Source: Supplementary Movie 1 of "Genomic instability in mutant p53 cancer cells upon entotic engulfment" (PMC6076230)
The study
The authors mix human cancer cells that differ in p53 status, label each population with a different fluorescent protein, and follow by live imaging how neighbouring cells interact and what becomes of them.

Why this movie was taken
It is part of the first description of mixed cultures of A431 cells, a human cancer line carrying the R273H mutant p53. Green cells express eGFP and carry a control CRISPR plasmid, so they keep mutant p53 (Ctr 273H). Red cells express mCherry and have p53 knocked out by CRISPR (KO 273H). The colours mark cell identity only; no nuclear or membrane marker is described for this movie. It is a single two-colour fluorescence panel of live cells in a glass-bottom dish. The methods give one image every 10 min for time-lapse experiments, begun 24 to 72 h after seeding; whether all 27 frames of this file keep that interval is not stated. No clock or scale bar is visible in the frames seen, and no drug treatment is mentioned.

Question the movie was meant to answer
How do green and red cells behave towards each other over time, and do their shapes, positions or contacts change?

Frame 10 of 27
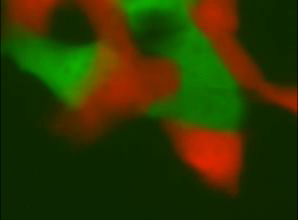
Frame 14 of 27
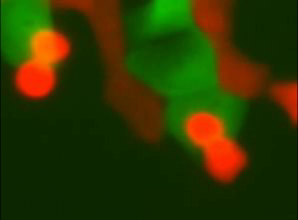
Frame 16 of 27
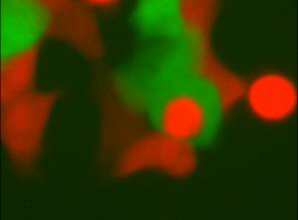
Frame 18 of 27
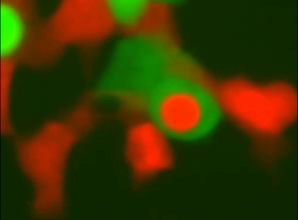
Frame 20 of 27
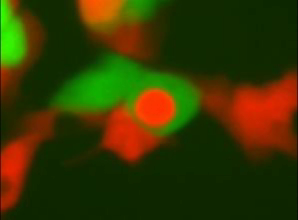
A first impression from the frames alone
A newborn knockout daughter is enclosed straight after cytokinesis while its sister spreads. Seen: the knockout mother rounds against the mutant-p53 cell and divides. One daughter lies over the neighbour and stays spherical, and a complete eGFP rim surrounds it by frame 18. The other daughter reaches free substrate and flattens. The sisters share genotype, reporter and age, so their differing fates point to position and re-adhesion rather than p53 loss alone. Established: mitotic rounding and weak substrate adhesion can promote entosis in other epithelial cells. Inference: the minutes to hours after division may be a window in which a mutant-p53 neighbour can take in a daughter that failed to re-attach. Host wrapping and self-driven entry are both possible.

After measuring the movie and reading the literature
A newborn daughter cell is swallowed by its neighbour
In one of the two red-cell divisions seen against a green neighbour, the daughter on the neighbour's side sank into it and was swallowed while its sister spread outside, an event the paper itself describes and that matches a known process called mitotic entosis.

First, what counts against a strong claim. Three red divisions are visible, giving six daughters, and one is enclosed. Two divisions took place against a green cell; one gave an enclosed daughter, and a daughter lying over green in the other was not enclosed in frames 14-17 before reaching the field edge. No other opened movie shows a newborn daughter entering (0 of 5; most start too late), and in Movie 2 an already rounded cell enters with no division seen. Adhesion, host force and cargo force were not measured and cannot be from this file.

The event itself is real. A red p53-knockout A431 cell rounds against a green mutant-p53 cell at frame 13 and divides at frame 14. The host-side daughter stays spherical; its green rim goes from 75% of twelve sectors at frames 14-16 to all at 18-21, while its sister spreads outside before becoming more compact at frame 18. It is not simple overlap: green inside it is about 55, while a truly overlapping daughter in the same frame keeps about 105. The host is already indented while the daughters touch, so entry starts by late cytokinesis, earlier than the first reader wrote.

The rim evidence has limits. The overlapping daughter that was not enclosed also scores 0.67. A stricter 24-sector test peaks at 0.96 and falls to 0.71 at frame 20. At frames 22-23, as the host rounds, green rises within the cargo, and at frame 22 the rim opens to half. Sealed enclosure cannot be claimed from this widefield movie.

Mitosis-linked entosis is the best explanation (about 0.8). That position or failed re-adhesion picks the sister is an untested inference (about 0.4): the sisters' shared genotype, reporter and age fit, one of two contacts does not establish it. Host wrapping and cargo-driven entry are not separated.

The paper reports this event. The movie description says the internalised cell has just undergone mitosis before one daughter is engulfed; Supplementary Fig. 1a shows stills of it with the sister outside; the text says cells being engulfed appeared rounded from entering or leaving mitosis. Panel a and f legends seem exchanged, and the stills imply about 40 min per frame.

The mechanism is known too. PMC5505699, opened, shows one or both daughters entering an adherent neighbour during or shortly after mitosis, including one daughter in MCF7 under basal conditions. What remains is a count of daughters by landing site and genotype, not a new finding.

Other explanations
(These can coexist; probabilities do not sum to 1.)
(1) The mother was already invading before division and the host-side half was carried in. For: mother pressed on the host with slight overlap at f13. Against: f13 rim 0.33, most of the sphere outside. About 0.25; also counts as mitotic entosis in PMC5505699.
(2) Active wrapping by the host. For: the last sectors to close at f17-18 lie away from the host body; PMC5624876 describes flattened host protrusions covering the inner cell in A431/MCF7. Against: early indentation at f14 also fits cell-driven entry. Not separable here; about 0.4 contribution.
(3) A cell above or below the host that only looks enclosed. For: widefield; 24-sector rim never full; rim opening and summed green at f22-23. Against: green excluded in f15-21 and again f24-27 (G 52-56), unlike the overlap control. About 0.15.
(4) Dying daughter phagocytosed. Against: smooth, bright, unfragmented to f27. About 0.05; no viability marker.

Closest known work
Nearest opened: PMC5505699 (eLife 2017, passages): every event analysed in Cdc42-depleted 16HBE cells had the inner cell entering during or shortly after mitosis, with one or both daughters entering; Video 7, 'a daughter of cell 1 is engulfed by cell 2', in adherent MCF7 under basal conditions; deadhesion, rounding and Rap1-controlled post-mitotic spreading as mechanism. Differs only in cell line and p53 pairing. Left as new: nothing shown; only an untested idea that sister position selects the cargo in p53-mixed cultures.
PMC6076230 (source, opened): same event, same movie; no sister comparison found.
PMC5624876 (opened, passages): entosis in adherent A431 and MCF7 with host protrusions; no daughter engulfment in the passages returned.
PMC12218370 (opened, passages): mutant p53 and engulfment; detached or rounded cells more prone; cites Liang et al. 2021, 'p53-dependent elimination of aneuploid mitotic offspring by entosis' (PMC7862607), which could not be opened, title only.
PMC9816111: search abstract only.

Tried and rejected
Overlap only: mostly rejected, as green is excluded in the cargo while a real overlap in the same frame keeps its green, except at f22-23 where green sums again. Duplicate frames: none. Contact with a mutant-p53 neighbour after division is enough: contradicted by the left division, f14-17, though that pair is at the field edge and its later fate is unknown. Repeat of newborn-daughter entry: none in five other movies. PMC7862607: unavailable.

